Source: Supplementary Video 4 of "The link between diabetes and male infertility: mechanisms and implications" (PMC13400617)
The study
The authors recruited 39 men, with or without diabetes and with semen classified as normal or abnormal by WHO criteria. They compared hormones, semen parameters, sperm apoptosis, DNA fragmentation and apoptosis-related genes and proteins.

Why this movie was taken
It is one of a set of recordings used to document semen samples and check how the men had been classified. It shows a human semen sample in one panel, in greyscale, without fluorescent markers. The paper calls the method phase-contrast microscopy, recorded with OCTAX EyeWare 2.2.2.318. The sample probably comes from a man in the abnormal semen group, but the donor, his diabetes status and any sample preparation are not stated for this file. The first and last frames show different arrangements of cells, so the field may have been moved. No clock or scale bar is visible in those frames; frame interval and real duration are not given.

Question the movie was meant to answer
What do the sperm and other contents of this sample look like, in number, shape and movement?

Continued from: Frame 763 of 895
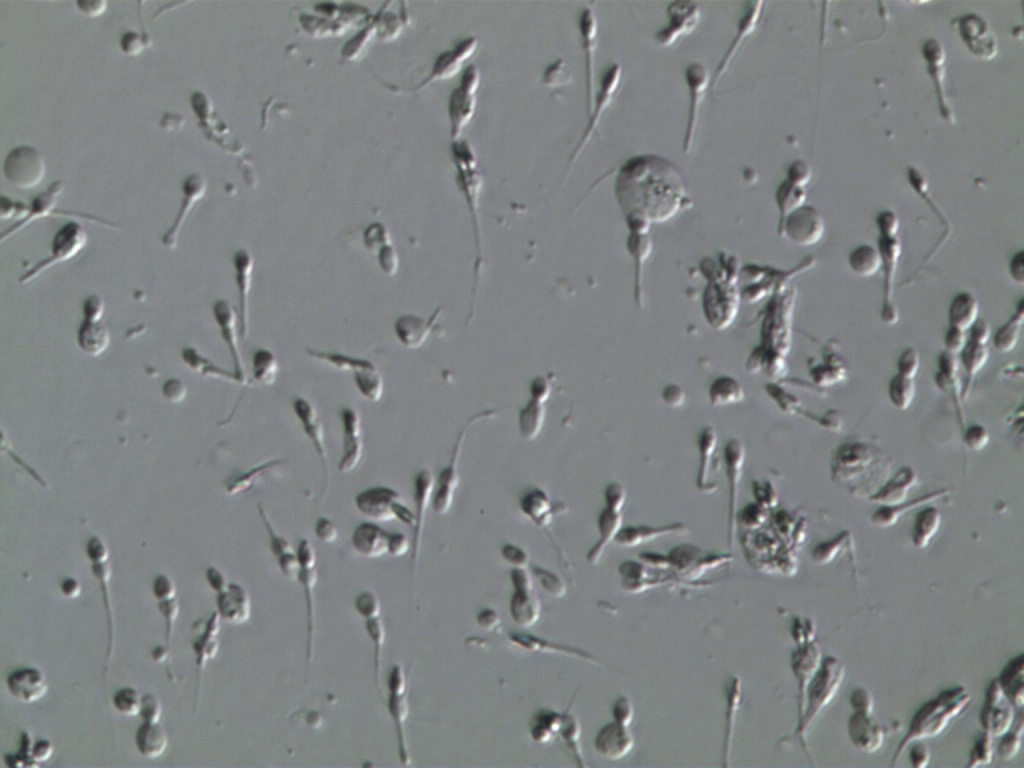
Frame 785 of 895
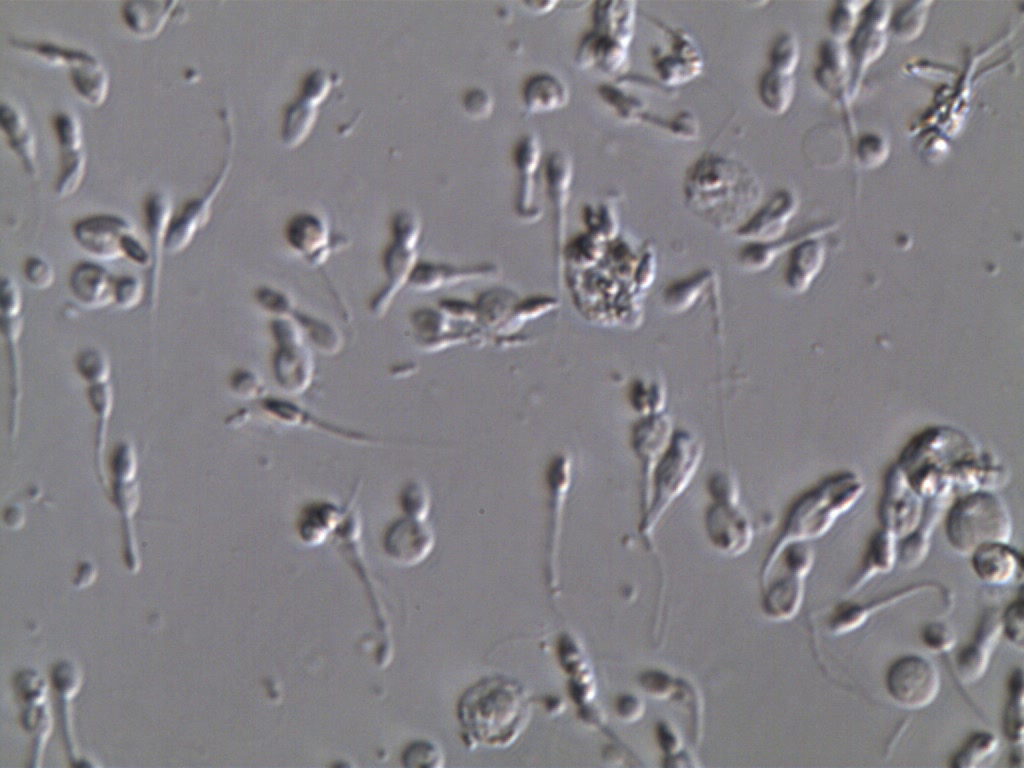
The living sperm beside the round cells is still in view and still flexing its tail. At the start of this stretch the tail tip hooks to one side, a moment later the tail is straight, and after the change of magnification it curves the other way, while the head stays beside the same upright neighbour and large oval cell. Opposite bends without travel mean its dynein still works but the beat does not carry it away. Otherwise no sperm visibly swims. The cells look about a third larger only because the magnification changed; allowing for that, they keep their spacing and angles. Part of the interval is dark, so brief movements could be missed.

The closer view shows that abnormal flagella are often longer than they seemed. One sperm's thick front section ends at a sharp kink, beyond which a fine filament runs on for several head lengths. This supports the earlier idea that a flagellum grows but bends where its thickened covering stops, which would probably spoil a propulsive wave. Two bulky sperm have tails meeting at one point, with one fine filament continuing. They may be incompletely separated spermatids or simply stuck together.

The coarse granular cell has dense, head-like bodies around its border, and another large cell nearby has similar bodies protruding from one side. Bound sperm or conjoined spermatids both remain possible.

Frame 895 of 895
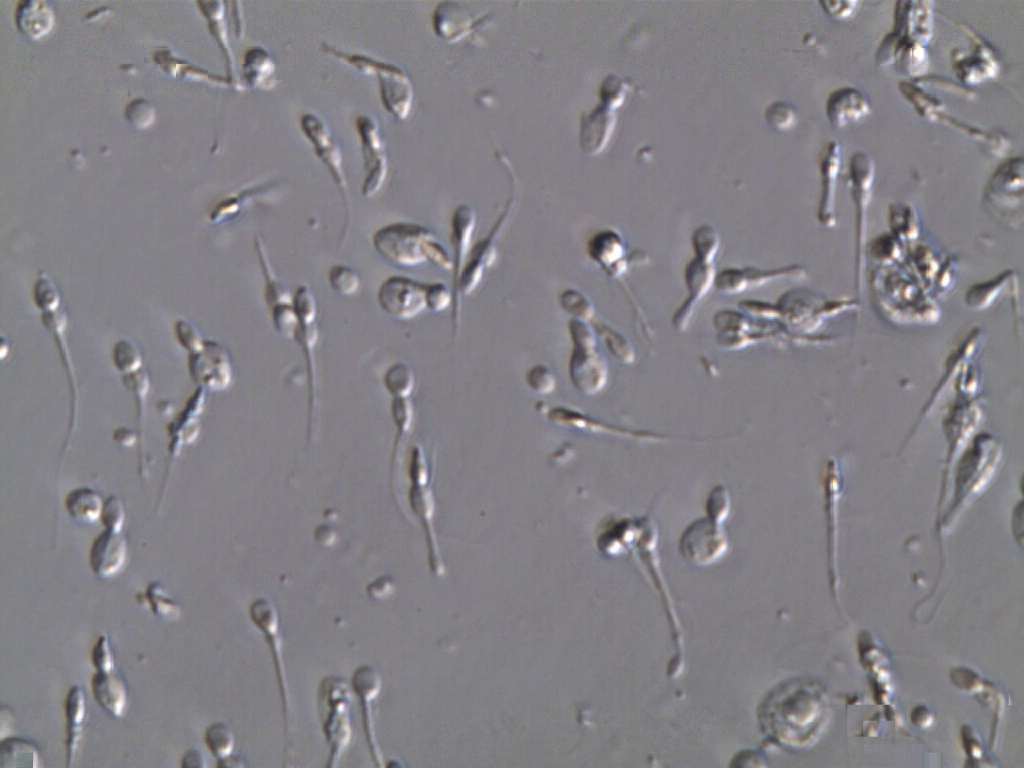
One sperm now swims farther than any other in the movie. It enters at the field's lower edge, passes the large granular cell, crosses an upright sperm and reaches the two bulky sperm with joined tails, covering about fourteen head lengths along a nearly straight path. Its advance is fairly even until it meets the pair, so its flagellum must sustain a coordinated beat with enough ATP. It passes its neighbours without sticking. After it goes by, the upright sperm's head swings over by about one head length while its fine tail end stays put, and the joined pair's filament folds into a loop; the swimmer's wake or contact could do this, or weak beats of their own.

Beside the large oval cell, the same long-tailed sperm as before repeatedly curves and straightens its tail while its head shifts only about one head length, so it beats without progress. Another sperm, lying almost level, slowly turns its head from broad to narrow and bends its tail, perhaps a weak beat too.

A small rod between the clumps tumbles in place, fitting Brownian motion in a fluid medium. Most remaining sperm keep their places despite that fluidity. The movie therefore shows a sample of mostly immotile, often bulky-necked sperm with round cells and debris, and a few live swimmers; it cannot reveal the cause or link it to diabetes.

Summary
Human sperm swim when axonemal dynein, fuelled by ATP, bends the flagellum in coordinated waves. That requires spermatids to build the tail, shed most of their cytoplasm and separate. In this sample many sperm carry bulky necks, thick or knobbed tails, or fused-looking forms, alongside round cells, granular cells and debris, so late sperm maturation was probably disturbed. Times are frame numbers, because real duration is unknown.

Most sperm kept their positions and angles throughout, even while small particles moved in the fluid, which favours settled, attached, dead or paralysed cells. A few were alive. One rocked and crept forward (109–193) and another gained two to three head lengths on a still neighbour (345–425). Two beat without getting anywhere (237–287; 651–895, the same cell through a change of magnification). Others travelled about five head lengths (345–395), four and then three more into a clump (469–533), six out of that clump (533–571) and fourteen (785–895). Denser areas and aggregates appeared as the operator moved the field; sperm at the large aggregate (around 617–651) neither visibly beat nor broke free, consistent with passive sticking. No treatment was applied, so the differences between areas reflect an uneven sample, not a response.

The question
The movie answers the question partly. It shows form well: malformed sperm predominate in every area, with bulky necks, swollen or short tails and apparent double heads, among round cells, granular cells and debris (frames 1, 237, 571, 895). Sperm with recognisable heads and slender tails are a minority.

It shows movement qualitatively: most sperm are immotile, about ten visibly beat or swim, and only a few of these progress (345–425, 469–571, 785–895). Field moves, refocusing, overlapping areas and unknown timing prevent a motility percentage or speed.

Number is least certain: cells and debris cover about 7% of the field at frame 1 and about 20% from frame 293 on, but without chamber depth or scale no concentration follows. The sample looks abnormal, but diabetes cannot be inferred.

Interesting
1. A sperm with a bulging neck swims about six head lengths (533–571), and others carry bulky necks with long fine flagella. The bulge, if it is cytoplasm, need not abolish tail assembly or motility. A small neck droplet is normal in human sperm and swells in dilute fluid, whereas excess cytoplasm exceeds about a third of the head [PMC3551780]; many bulges here are larger than that. The swimming is fairly certain; the bulge's identity is not. Electron microscopy and live imaging with a membrane dye, comparing fresh and osmotically controlled samples, could separate retention from swelling.

2. Two heads appear to share one tail (533, 571), and large bodies carry dense rods at one end (291, 763). Spermatids may have failed to separate. Confidence is moderate for the double head and low for the large bodies, which could be macrophages holding sperm. DNA, acrosome, tubulin and CD68 staining would help.

3. A thick tail section kinks into a fine filament (785). The outer tail structures may end early or be malformed, spoiling the wave; disordered fibrous sheath is a known cause of severe immotility [PMC3551780]. Confidence is low to moderate; electron microscopy and AKAP4 staining could test it.

